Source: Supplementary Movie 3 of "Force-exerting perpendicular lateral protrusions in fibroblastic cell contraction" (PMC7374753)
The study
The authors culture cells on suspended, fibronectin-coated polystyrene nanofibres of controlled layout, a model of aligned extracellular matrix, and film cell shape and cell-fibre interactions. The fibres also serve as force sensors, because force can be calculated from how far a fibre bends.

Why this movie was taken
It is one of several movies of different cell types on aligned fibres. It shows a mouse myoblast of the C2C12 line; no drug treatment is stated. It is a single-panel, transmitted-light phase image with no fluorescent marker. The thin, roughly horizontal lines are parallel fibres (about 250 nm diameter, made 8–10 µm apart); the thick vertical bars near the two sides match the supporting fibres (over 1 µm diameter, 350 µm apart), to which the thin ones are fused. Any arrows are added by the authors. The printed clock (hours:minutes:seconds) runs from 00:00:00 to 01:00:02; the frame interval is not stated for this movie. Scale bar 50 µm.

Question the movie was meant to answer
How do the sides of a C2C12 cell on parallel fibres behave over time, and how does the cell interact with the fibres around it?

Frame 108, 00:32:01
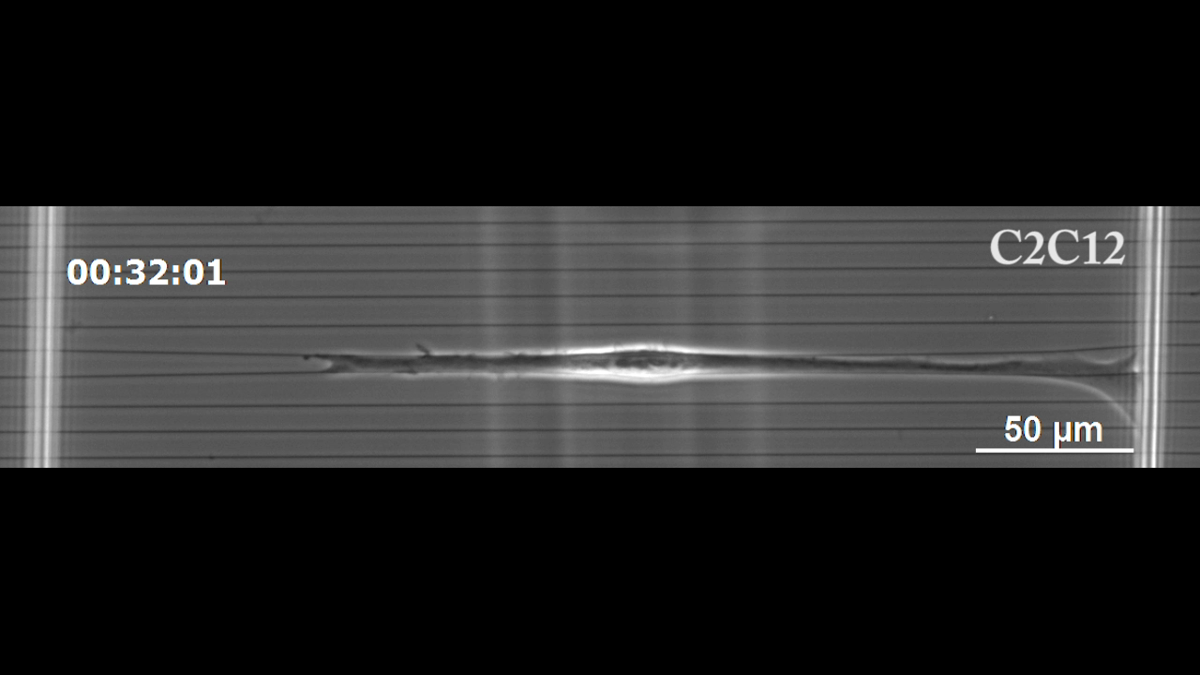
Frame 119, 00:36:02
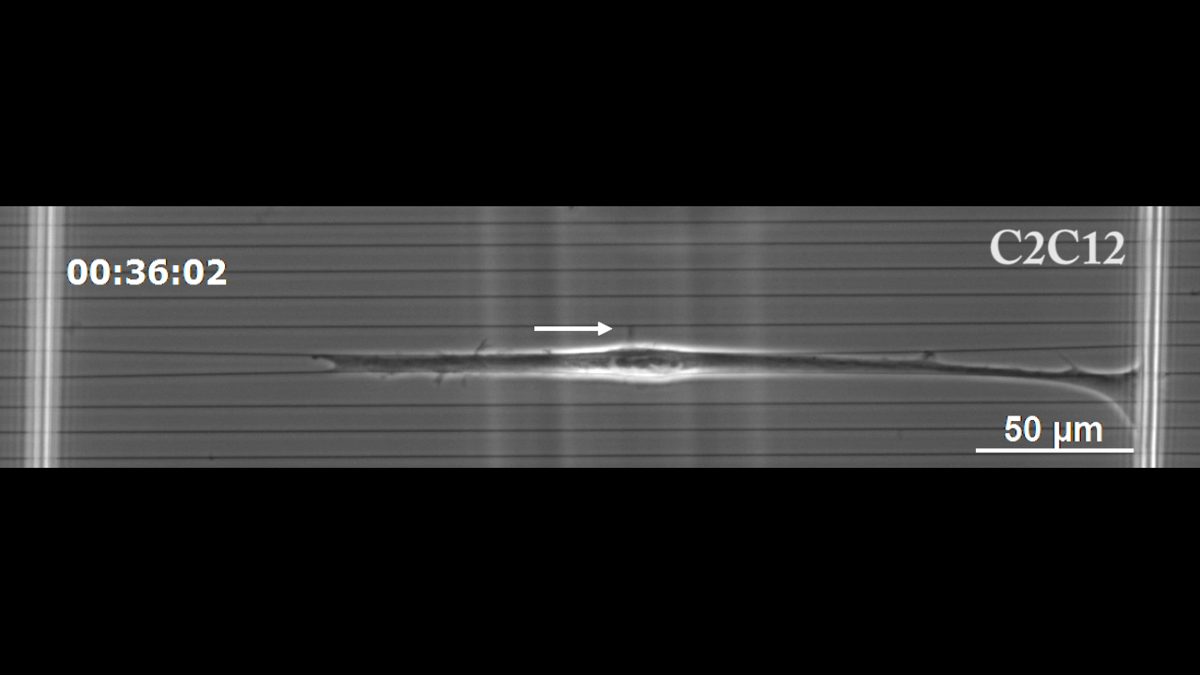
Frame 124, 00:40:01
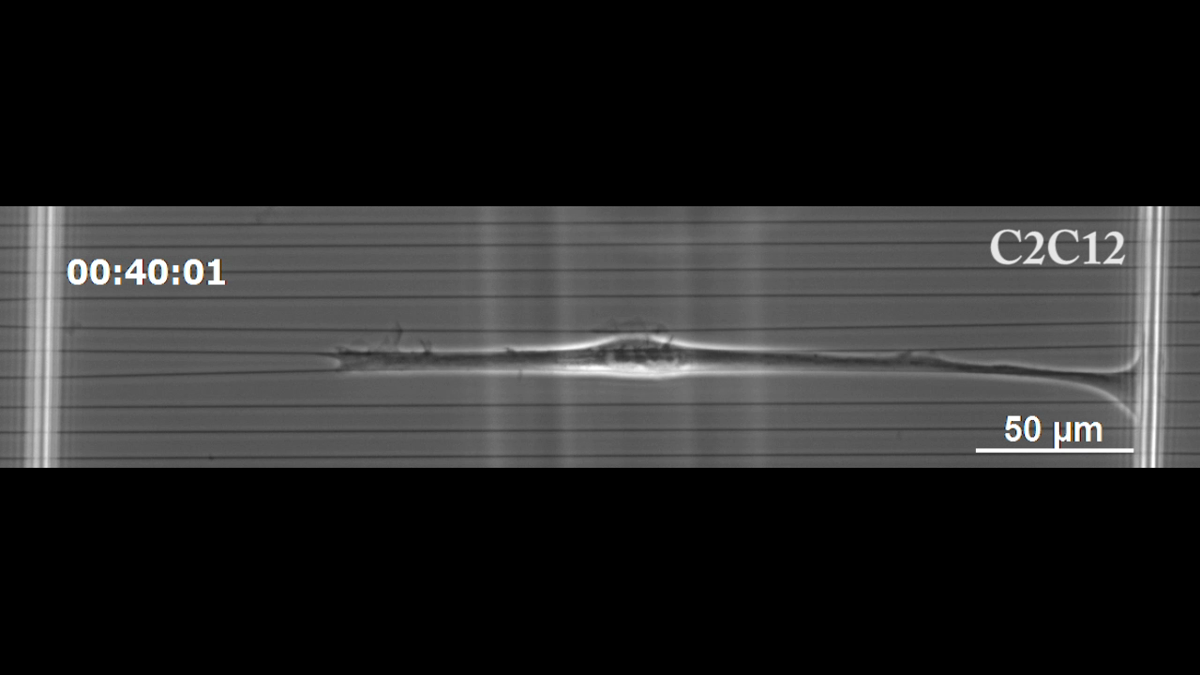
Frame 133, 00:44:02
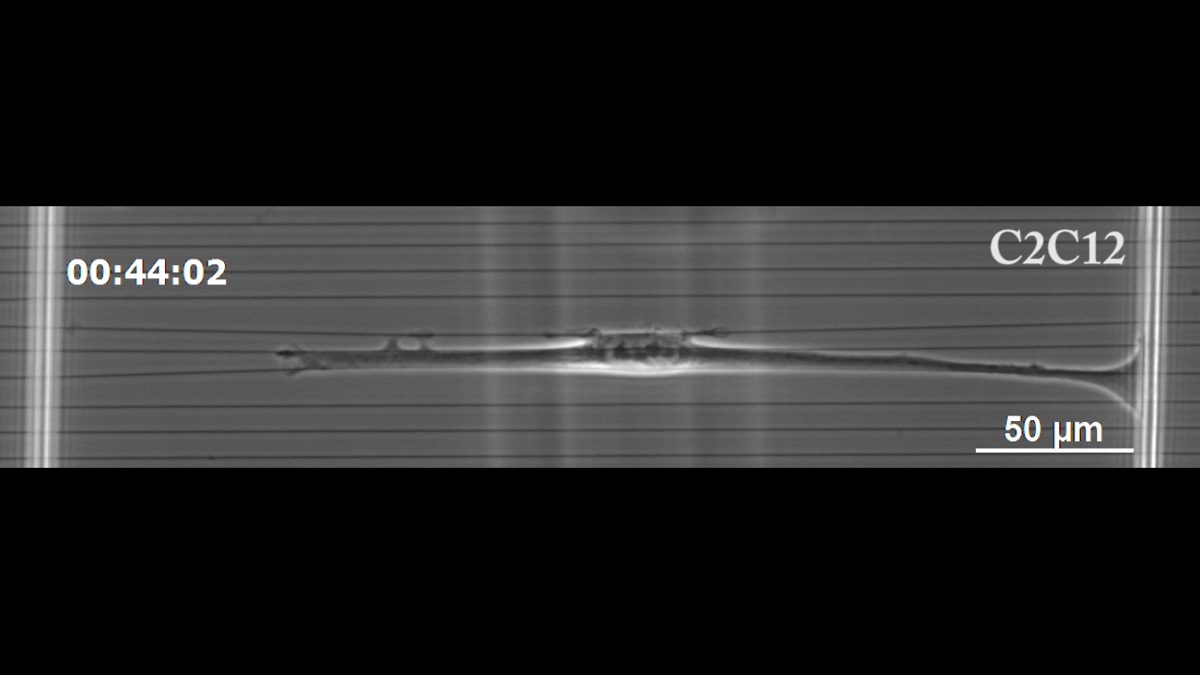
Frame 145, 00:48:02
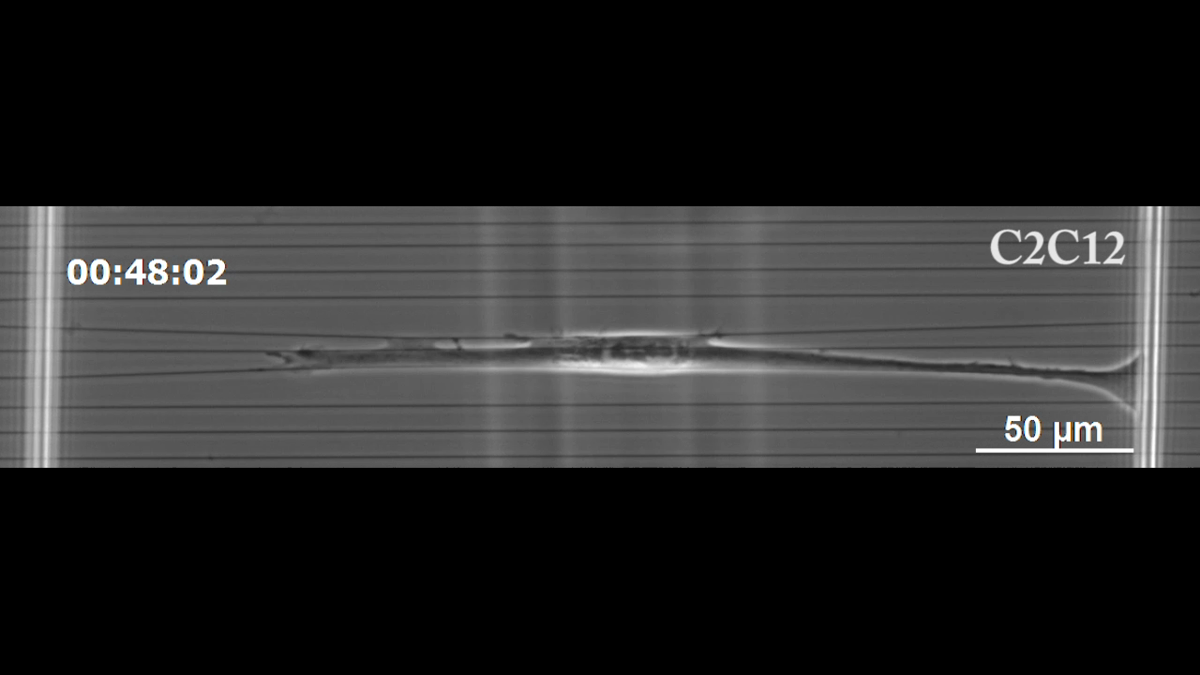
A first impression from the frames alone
A second capture follows the first within one interval, perhaps because the first pull brought the fibre closer. Seen: no side strand reaches a fibre until 00:36:02, although a pair of spikes near the fork reached about 6 µm at 00:08:02. By 00:40:01, with the fibre bowed about 2 µm at the body, a second distant strand has crossed the same fibre. Established: a taut fibre pulled at one point is displaced along its length, so the gap near the fork also narrows, probably by about 1 µm if the shape is triangular. Inference: the first capture may make later ones easier, through a smaller gap or a cell-wide rise in protrusion. With one pair of events, coincidence remains possible.

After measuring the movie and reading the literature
Cell grabs neighbouring fibre twice within eight minutes
One muscle precursor cell that had touched no neighbouring fibre for half an hour caught one near its nucleus and, by the next picture four minutes later, had caught the same fibre again about 73 µm away, but nothing in the film shows that the first pull made the second catch possible.

First, what could not be tested: whether one capture causes another. This is one pair of events in one cell at 4-minute sampling; waiting times in many cells, and fibres pulled without a cell or too stiff to bend, are missing.

The cell lies along two parallel fibres and sends short strands ("twines") sideways. The file holds sixteen images, each repeated, so the finding rests on three: 36, 40 and 44 minutes.

The observation holds. For 32 minutes the upper neighbouring fibre stays essentially flat. At 36 minutes one faint strand reaches it above the nucleus, and the fibre is bent by 0.29 µm. At 40 minutes the bend is 2.0 µm and another strand crosses the same fibre about 73 µm away, behind the fork. At 44 minutes two bridges stand there, by 48 minutes a sheet. The longest earlier strand on that arm reached about 5.5 µm of a gap of about 9.2 µm.

The causal reading is not established. The gap at the second site falls from 9.1 to 6.7 µm between two images, but the second strand is already in the second image. The bent fibre has a kink where this strand meets it: adding a load at x=400 halves the fitting error, while the 36-minute profile needs none. So the second strand was probably already pulling. In that string fit the first contact accounts for about 1.1 µm and the second for about 0.4 µm; the cell's own fibre also moved closer. The first pull and the cell's movement would leave about 7.5 µm, beyond any earlier strand, so a longer strand was needed anyway. The successful one measures about 10 µm with its overhang, as long as the unbent gap; but twines keep growing after attachment, so this does not settle the order.

The simplest account is local ruffling. The same flank made strands at 8, 20, 24 and 32 minutes, and about five at 40 minutes. That burst follows the first capture, so a link is not excluded; the opposite side did not increase, which argues against a cell-wide response.

Of five other movies, three could be scored. One (Movie 15) shows two captures of one fibre about 15 minutes apart, arm first. Two (3T3, HeLa) show one body contact and no distant second, which speaks against a general rule.

The paper prints these two images in Supplementary Fig. 1 and marks only the first contact. It describes twines along the whole cell and the pulled fibre becoming a new base. I found no waiting-time or gap analysis. Self-reinforcing fibre pulling by single cells is known in collagen (PMC8956187). What remains is a modest, untested idea.

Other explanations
1. Gap narrowing helped (about 25-30%). For: body pull alone is fitted as moving the fibre about 1.1 µm at x=400, and the cell's own fibre moved about 0.5 µm the other way, so the gap could have fallen to about 7.5 µm; Movie 15 has a second capture after a bend. Against: 7.5 µm is beyond every earlier strand (at most about 5.5 µm), so a longer strand was needed in any case; part of the bend is the second strand's own pull; at 36 min fibre motion had narrowed the gap by only 0.2 µm; in 2 of 3 scorable movies (3T3, HeLa) a body contact was not followed by a distant capture, though HeLa makes few twines.
2. Cell-wide rise in protrusion caused by the first capture (about 10%). For: the upper-side strand count rises at 40 min. Against: lower-side strands fall (about three at 36 min, about one at 40 min), so the burst is one-sided.
3. The second contact came first, or overlaps the fibre only in projection: effectively excluded. At 36 min there is no strand at x~400 and no second kink; at 40 min the fit puts a load there, and two bridges stand there at 44 min.
4. Drift or focus artefact: excluded by two static reference fibres.

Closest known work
PMC7374753 (opened, source): same capture and pulling of a neighbouring fibre, perpetuation by using it as a new base, and several PLPs per cell. Differs: no waiting times between captures and no gap-narrowing mechanism found in what I read.
PMC8956187 (opened, passages), nearest outside paper: single cells pull deformable collagen fibres and this reinforces their own migration; blocking fibre deformation lowers persistence. Differs: migration direction in random collagen, not successive captures of one fibre.
PMC5668372 (abstract in search only, not opened): platelets pull fibrin fibres transversely by filopodia and densify the network; no capture-probability test seen there.
Fibre recruitment in engineered fibrillar matrices (Baker and colleagues, 2015) is recalled from memory; PMC4654682 was tried and is not in the open collection, so it is a lead, not a test.
Left as new: only the untested idea that one pulled fibre couples distant protrusions of one cell. Five searches were run, so absence from print is not shown.

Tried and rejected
Looked for contact or fibre bending before 36 min: none. First string fits gave rms about 1.4-1.7 because edge points beyond x=1100 were mistracked; repeated on x 80-1090. Neighbour tracking at x 400-720 is unreliable after 40 min (nan or jumps under the cell) and was not used. The strand detector also picked up illumination stripes and halo edges near x~505-555; these were ignored and counts checked by eye, so counts are approximate. Lower side and right arm as controls: no captures, but the lower fibre was not pulled and the right tail moved away, so neither tests the idea.

